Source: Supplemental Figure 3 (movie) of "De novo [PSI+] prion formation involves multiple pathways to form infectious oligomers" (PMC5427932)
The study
[PSI+] is the prion form of the translation termination factor Sup35. The authors overexpress the Sup35 prion domain fused to GFP in budding yeast to induce the prion, follow living cells by 3D time-lapse microscopy, and test cell lysates biochemically and by transfection.

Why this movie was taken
It is one of a set of time-lapse examples of individual cells during induction. Cells are Saccharomyces cerevisiae 74-D694 [psi-][PIN+] carrying a plasmid with Sup35PrD-GFP under the copper-inducible CUP1 promoter. Green shows Sup35PrD-GFP. Cells with diffuse fluorescence were chosen after about 18 h of induction, stuck to concanavalin A-coated glass and filmed for several more hours (63x oil objective, about ten z-layers 0.5-1 µm apart, deconvolved; display probably a maximum projection). Single green panel. The methods give 30 s or 1 min between acquisitions; the interval between the frames of this file is not stated. No scale bar or clock is visible.

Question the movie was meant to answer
Does the distribution of Sup35PrD-GFP in the cells change over time, and if so, how, where and in what order?

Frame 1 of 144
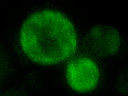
Sup35 normally helps ribosomes stop at stop codons; its prion domain, rich in glutamine and asparagine, can also refold into amyloid that templates further copies, and that self-propagating state is [PSI+]. These budding yeast start without it, but they carry [PIN+], another prion (usually the Rnq1 amyloid) known to help Sup35 nucleate. Copper drives the CUP1 promoter to overproduce Sup35PrD-GFP, raising the chance that a first aggregate forms. The experiment asks when and where soluble protein gives way to assemblies, given that chaperones, vacuole-linked deposit sites and division can all shape their fate.

At this point, after about 18 hours of induction, the protein still looks soluble. In the large cell Sup35PrD-GFP fills the cytoplasm smoothly and is depleted from a broad central region, most likely the vacuole, which cytosolic protein does not enter. The smaller cell touching it is filled almost evenly and more brightly, probably because it has little vacuole along the light path; it may be its daughter, though contact alone does not prove that. A dimmer neighbour probably holds less fusion protein, as expected if plasmid copy number varies. No cell shows a distinct focus, ring or fibre, although oligomers too small to resolve could already exist within the diffuse pool.

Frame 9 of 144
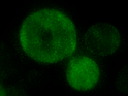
Sup35PrD-GFP still behaves mainly as a soluble cytosolic protein in all the cells, so no clear switch to assemblies has happened yet. What does change is the space it is excluded from. In the large cell the dark central region shifts shape and narrows, with fluorescent cytoplasm now seen over part of where it was. The vacuole is probably moving or remodelling, as yeast vacuoles readily do, although a small change in focal depth could look similar.

Near the cortex of the large cell, on the side facing the dim neighbour, a faint enrichment recurs and is now a small spot. It could be an early cluster of prion-domain protein, but it is barely above the surrounding grain and the cytoplasm around it is not depleted, so most molecules would remain soluble. The smaller bright cell stays evenly filled. The slight overall dimming probably reflects bleaching or frame-to-frame variation rather than protein loss.

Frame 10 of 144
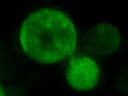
Sup35PrD-GFP remains predominantly soluble, but in the large cell its cytoplasm now looks less even. Broad, soft-edged enrichments lie between the cortex and the dark centre, and a second dim area has opened on the side facing the dim neighbour. Vacuole lobes shifting and squeezing the cytosol between them would probably produce this pattern; loose clustering of prion-domain protein is possible, but no patch is compact or drains the cytoplasm around it.

The small cortical spot stays in place, though it stands out slightly less from its surroundings, and a wider patch has appeared beside it, somewhat deeper. A fixed position fits a local thickening of cortical cytosol as well as a small cluster, and without any gain in contrast it is not evidence of a growing aggregate.

The smaller cell stays filled without a focus. All the cells brighten together in one step, which points to acquisition or focus rather than a burst of CUP1-driven synthesis, and makes bleaching a less likely cause of the earlier dimming.

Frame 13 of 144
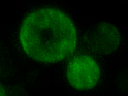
Sup35PrD-GFP is still mostly soluble, and the uneven pattern in the large cell is reverting rather than maturing into aggregates. The enrichments beside the dark centre and near the cortex facing the dim neighbour weaken over successive frames and blend into smoother cytoplasm. A growing amyloid would be expected to hold its molecules and compact, so this reversal favours cytosol shifting around vacuole lobes, although loose, reversible clusters are not excluded.

The excluded centre becomes rounder and darker, while the second dim area beside it grows less distinct. Probably the vacuole has rounded up or its lobes have moved so that less cytoplasm overlies it; a small focal shift could contribute. One broad, soft enrichment remains on the side facing the smaller cell, but it has no sharp edge and the surrounding cytoplasm is not drained.

The smaller cell shows only faint, changing mottling and no stable focus. All the cells dim together again, so the fall in signal says little about how much protein they hold.

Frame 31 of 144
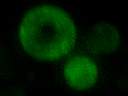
Sup35PrD-GFP has still not switched from soluble protein to visible assemblies; the clearer change is in the vacuole-like space that excludes it. In the large cell this space widens into one broad, rounded region and the separate dim area beside it is lost, leaving the cytoplasm as a thick ring. Vacuole lobes have probably merged or moved together, although a focal shift could contribute.

The soft enrichment facing the smaller cell fades, then returns as a broad, slightly patchy area, while another patch farther around the ring appears, weakens and reappears. This coming and going fits thicker pockets of cytosol around a mobile vacuole better than growing amyloid, which should retain protein and sharpen. Reversible clusters remain possible, but the rest of the ring is not drained.

The smaller cell briefly becomes mottled on the side toward the large cell, then evens out, so this too gives no sign of stable nucleation.

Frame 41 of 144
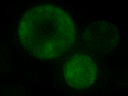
Sup35PrD-GFP is still largely soluble, but the large cell now keeps one enrichment long enough to take it more seriously. The broad band facing the smaller cell narrows into a patch that reaches inward toward the vacuole-like space. The patch then drifts a short way around the ring, away from the smaller cell. It survives several rounds of overall brightening and dimming, and by the end it stands out more clearly from the cytoplasm beside it.

A loose cluster of prion-domain protein near the vacuole could do this, which modestly weakens my earlier preference for passing pockets of cytosol. A wedge of cytosol between vacuole lobes remains at least as likely, because the patch is soft-edged, mobile and leaves the rest of the ring fluorescent. A second, cortical enrichment on the opposite side from the dim neighbour also recurs, without sharpening.

The smaller cell is slightly mottled but has no focus. Neither cell yet shows the compact, protein-draining assembly expected of advanced aggregation.

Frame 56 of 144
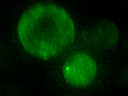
Sup35PrD-GFP is now beginning to gather into compact assemblies, most clearly in the smaller cell. A compact spot appears at its left flank at frame 47, fades over the next few frames, and returns at frame 51 as a short streak near the cortex. A small spot then appears once near the cell's middle, and from frame 54 a sharp focus again lies close to the cortex. This may be one assembly diffusing through the cytosol, or several brief ones; the sampling cannot tell. The overall brightness also changes and focus shifts somewhat, but the focus outshines its own cytoplasm, which a global change would not produce.

The large cell shows weaker versions, starting slightly later: a compact spot beside a second patch at frame 51, then small puncta near the cortex within its long-lived enrichment. Loose clustering there now looks more plausible than I first allowed, though the puncta do not stay put.

Both cytoplasms remain bright, so most protein is probably still soluble. These foci could be early amyloid or reversible condensates; GFP alone cannot distinguish them.

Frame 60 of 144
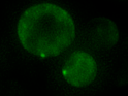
Sup35PrD-GFP assemblies now persist in both bright cells, each holding one focus at its periphery. In the smaller cell the focus shifts outward to the cortex and then stays within a short stretch of it. In the large cell the weak cortical punctum strengthens into a distinct focus that remains nearby, so the earlier impression that its puncta do not stay put no longer holds. Persistence favours a growing aggregate over passing cytosol, and the confinement suggests tethering near the cortex or trapping against it, for example at a peripheral protein-deposit site or actin patch. GFP alone identifies neither the partner nor amyloid.

Both foci stretch into streaks and then look round again. Because the streaks point the same way in both cells, blur or focus may contribute, so I would not call them fibres. The cytoplasm dims at the end, but so does the dim neighbour, so this is not evidence of depletion; much protein still appears soluble.

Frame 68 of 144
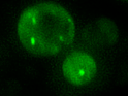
The large cell now carries several Sup35PrD-GFP assemblies instead of one, so aggregation is spreading within its cytoplasm. Its peripheral focus fades and shifts slightly inward, then three separate foci appear almost together around the vacuole-like space; they remain recognisable through a blurred moment. By the end a weaker spot also lies at the cortex facing the dim neighbour. The strongest focus could be the original one displaced, but the sampling cannot prove it. Independent nucleation, or fragments seeding new growth (Hsp104 severs Sup35 amyloid in other work), could multiply them. Such a sudden joint appearance may also mean that existing foci moved into focus.

The smaller cell's focus leaves the cortex and ends near the cell's middle in projection, so lasting cortical tethering, which I suggested earlier, now looks unlikely; mobile or briefly docked assemblies fit better. The final brightening includes the dim neighbour and is not evidence of growth. Both cytoplasms remain fluorescent, so much of the protein is probably still soluble.

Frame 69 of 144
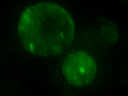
The Sup35PrD-GFP assemblies are moving as separate bodies within the cytoplasm. In the large cell the strongest focus travels about a tenth of the cell's width outward to the cortex, while the focus on the far side of the vacuole-like space barely shifts and the cell outline stays put. Stage drift would carry both foci together, so the strongest one is probably diffusing or being carried by local cytoplasmic flow. In other work newly formed Sup35NM-GFP foci of this kind are mobile for about 20-30 minutes before settling, and that mobility does not need actin (PMC9321047). The smaller cell's focus stays near the middle in projection, again arguing against firm cortical anchoring.

The large cell's third focus is no longer distinct in this frame. The soft enrichment nearer the cortex, which already lay beside it, remains, and the weak cortical spot has blended into the rim. A focus that was followed for several frames has more likely left the sampled planes or moved into that enrichment than dissolved, so one frame does not undo the rise in number. The shared dimming includes the dim neighbour and gives no evidence of dissolution.

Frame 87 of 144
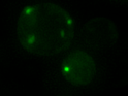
Sup35PrD-GFP aggregation is now established in both bright cells: assemblies persist and gain contrast as the surrounding cytoplasm dims. In the large cell the cortical enrichment opposite the dim neighbour sharpens into a compact focus, and another focus appears at the rim facing that neighbour and slides along it. Both last, joining the two existing foci, so four recur together; a fifth small spot shows only briefly beside the rim focus. Separate nucleation or seeding by fragments could explain the higher number; no focus is clearly seen splitting.

The smaller cell's single focus moves quickly from the middle to the periphery, brightens, then slides along the flank and lingers there, which fits a mobile assembly that docks loosely. Recruitment of soluble protein would explain foci strengthening while cytoplasm fades, but the dim neighbour, which has no focus, loses about half its signal too. The two bright cells lose only slightly more than that, so bleaching or acquisition accounts for most of the fading and depletion is not yet shown. The large cell's inward-shifted focus looks broader, perhaps a loose cluster or out of focus.

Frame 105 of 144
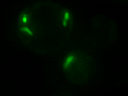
Sup35PrD-GFP assemblies are changing from compact foci into rods, a sign that they are solid and ordered rather than liquid. In the smaller cell the focus lengthens along the flank. In the large cell the inward-shifted, broad focus sharpens into a tapered rod that ends up bent. A droplet would tend to stay round, whereas amyloid fibres extending at their ends or packing into aligned bundles would elongate. The rods now point in different directions, so blur cannot explain them.

The rods also turn and travel. The smaller cell's briefly shows a round head and looks shorter, probably tilting upright, then lengthens again to nearly half the cell's diameter. In the large cell the assemblies draw into two pairs, one nearly end to end; whether they join or merely overlap in projection is unclear.

Both cytoplasms now fade faster than the dim neighbour: the large cell's drops from about twice its level to about one and a half times, and the smaller cell's from about three times to about two and a half. Bleaching still accounts for much of the dimming, but the extra loss fits recruitment of soluble protein into the rods.

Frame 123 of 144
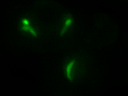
The Sup35PrD-GFP assemblies now behave as long, bendable bundles, and in the smaller cell elongation is clearest. Its rod swings along the flank, shortens briefly as if tilting, then bows into a thin crescent about a third longer in projection than when the interval began, convex toward the nearby cortex. Growth at fibre ends or sideways packing of fibres could lengthen it, and confinement by the cortex or an organelle may bend it, though tilting can also change apparent length. Its cytoplasm falls further relative to the dim neighbour but stays about twice as bright, strengthening the case that soluble protein is being recruited, alongside bleaching. The large cell's cytoplasm is now close to the dim neighbour's level.

In the large cell, the nearly end-to-end pair shortens into a compact cluster, then reappears as one straight, tapered rod. Such rapid, reversible shortening fits tilting better than disassembly; the pieces have probably joined, or were parts of one bundle all along. On the opposite side, the bent rod straightens briefly and bends again, while the bright focus closes in until the two touch in projection. Contact is plausible, fusion unproven.

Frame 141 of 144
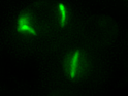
The Sup35PrD-GFP bundles now behave like solid rods that the cytoplasm turns and moves about, and the smaller cell's rod keeps lengthening. It holds its bow along the flank while its projected length creeps up, then jumps within a frame or two; by the end it is over a third longer than at the start, about four fifths of the cell's diameter. The jump is too abrupt for growth alone and probably includes tilting into the plane, but the rod is also longer when bowed, so growth is likely as well. It straightens and bows again while still at the flank, and is bowed once more as it shifts toward the cell's middle before looking straight. Its bend therefore does not simply depend on contact with the cortex: a curved rod rolling through an edge-on view explains the alternation best, though some flexing is possible.

In the large cell the rod facing the dim neighbour swings, travels along the periphery away from the smaller cell and bows, with its thicker head leading. Across the vacuole-like space, the bright focus elongates, then becomes a broad patch against the bent rod. It has probably tilted or moved out of focus, though loosening is possible; fusion remains unproven.

The large cell's cytoplasm stays nearly dark and the smaller cell's keeps a weak glow, so some protein there probably remains soluble.

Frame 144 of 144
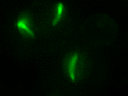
The Sup35PrD-GFP bundles end the movie as mobile rods that are curved or bendable. In the smaller cell the rod briefly widens into a spindle, narrows, then bows again toward the nearer flank while still lying well inside the cell. A curved rod rolling through an edge-on view explains this best.

In the large cell the tail of the rod facing the dim neighbour swings inward while its head barely moves, so the rod bends more. Across the vacuole-like space, the broad patch shrinks and then gives way to a compact spot in line with the straightened rod. This favours a tilting bundle over loosening, but fusion is still unproven.

Overall, diffuse protein became small mobile foci, which persisted and then elongated into rods as the cytoplasm faded: several in the large cell, one in the smaller. The dim neighbour formed none, consistent with low Sup35PrD-GFP. Whether these rods establish heritable [PSI+] is not shown here.

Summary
Sup35's prion domain can be soluble or assemble into self-templating amyloid; overproduction in [PIN+] cells favours the switch. No clock or frame interval is given, so times are frame numbers. From frames 1 to about 46, Sup35PrD-GFP filled the cytoplasm of both bright cells and was depleted from the large cell's probable vacuole, with only soft, shifting enrichments. A compact focus first appeared in the smaller cell at frame 47 and in the large cell at frame 51; both flickered, then each cell kept one peripheral focus by frame 60. The foci moved, so firm anchoring is unlikely. The large cell had three foci from frame 64 and about four recurring by frame 87; the smaller cell kept one. Between frames 87 and 105 foci became rods, and both cytoplasms began to fade clearly faster than the dim neighbour, so recruitment of soluble protein adds to a large shared dimming that is probably mostly bleaching. The smaller cell's rod grew from nearly half the cell's diameter at frame 105 to about four fifths by frame 144, partly by tilting into view. By then the large cell showed two main bodies, perhaps joined from several, and the smaller cell one curved rod. The dim neighbour formed no lasting focus.

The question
Yes, the distribution changes, in the same order in both bright cells. Sup35PrD-GFP is diffuse (frames 1 and 31), then gathers into small foci (from frames 47 to 51), peripheral at frame 60 but soon mobile. These brighten, multiply in the large cell (from frame 64) and elongate into rods as diffuse signal falls (frames 87 to 105); longer or bent rods dominate by frame 144. Total signal per bright cell did not fall relative to the dim neighbour, as expected if protein moved into assemblies rather than being lost, although assemblies may also bleach more slowly. The movie answers clearly for diffuse to focus to rod, but only partly for location and mechanism. Sampling and depth leave open where each assembly nucleated, whether foci matured directly into particular rods, and whether they fused. Two bright cells show neither how general this is nor heritable [PSI+]; in another movie of the set, cortical bands extend into rings instead of short rods.

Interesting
1. The large cell made several assemblies, the smaller one only one. More volume may allow more independent nucleation, or Hsp104 may fragment an early seed; in other work actin mutants keep several foci where wild-type cells usually end with fewer (PMC9321047). Count is fairly sure, cause unknown. Test: track foci in fast 3D across many cell sizes, with and without acute Hsp104 inhibition after foci form.

2. The dim neighbour never formed a lasting focus, and the large cell's cytoplasm emptied further than the smaller cell's, ending close to the dim neighbour's level while the smaller cell's stayed about twice as bright. Nucleation may need a threshold concentration, and more growing ends may drain protein faster. Low confidence, with one cell of each kind and bleaching. Test: titrate copper, measure starting GFP and time to first focus, and correct with a non-aggregating GFP.

3. The rods look curved or straight by turns while travelling, and two near end-to-end bodies became one rod. They may be curved bundles that roll and tilt, with some flexing, and that join. Curvature is fairly sure, flexing and joining uncertain. Test: two-colour fusion by mating, FRAP along rods, and correlative electron tomography.

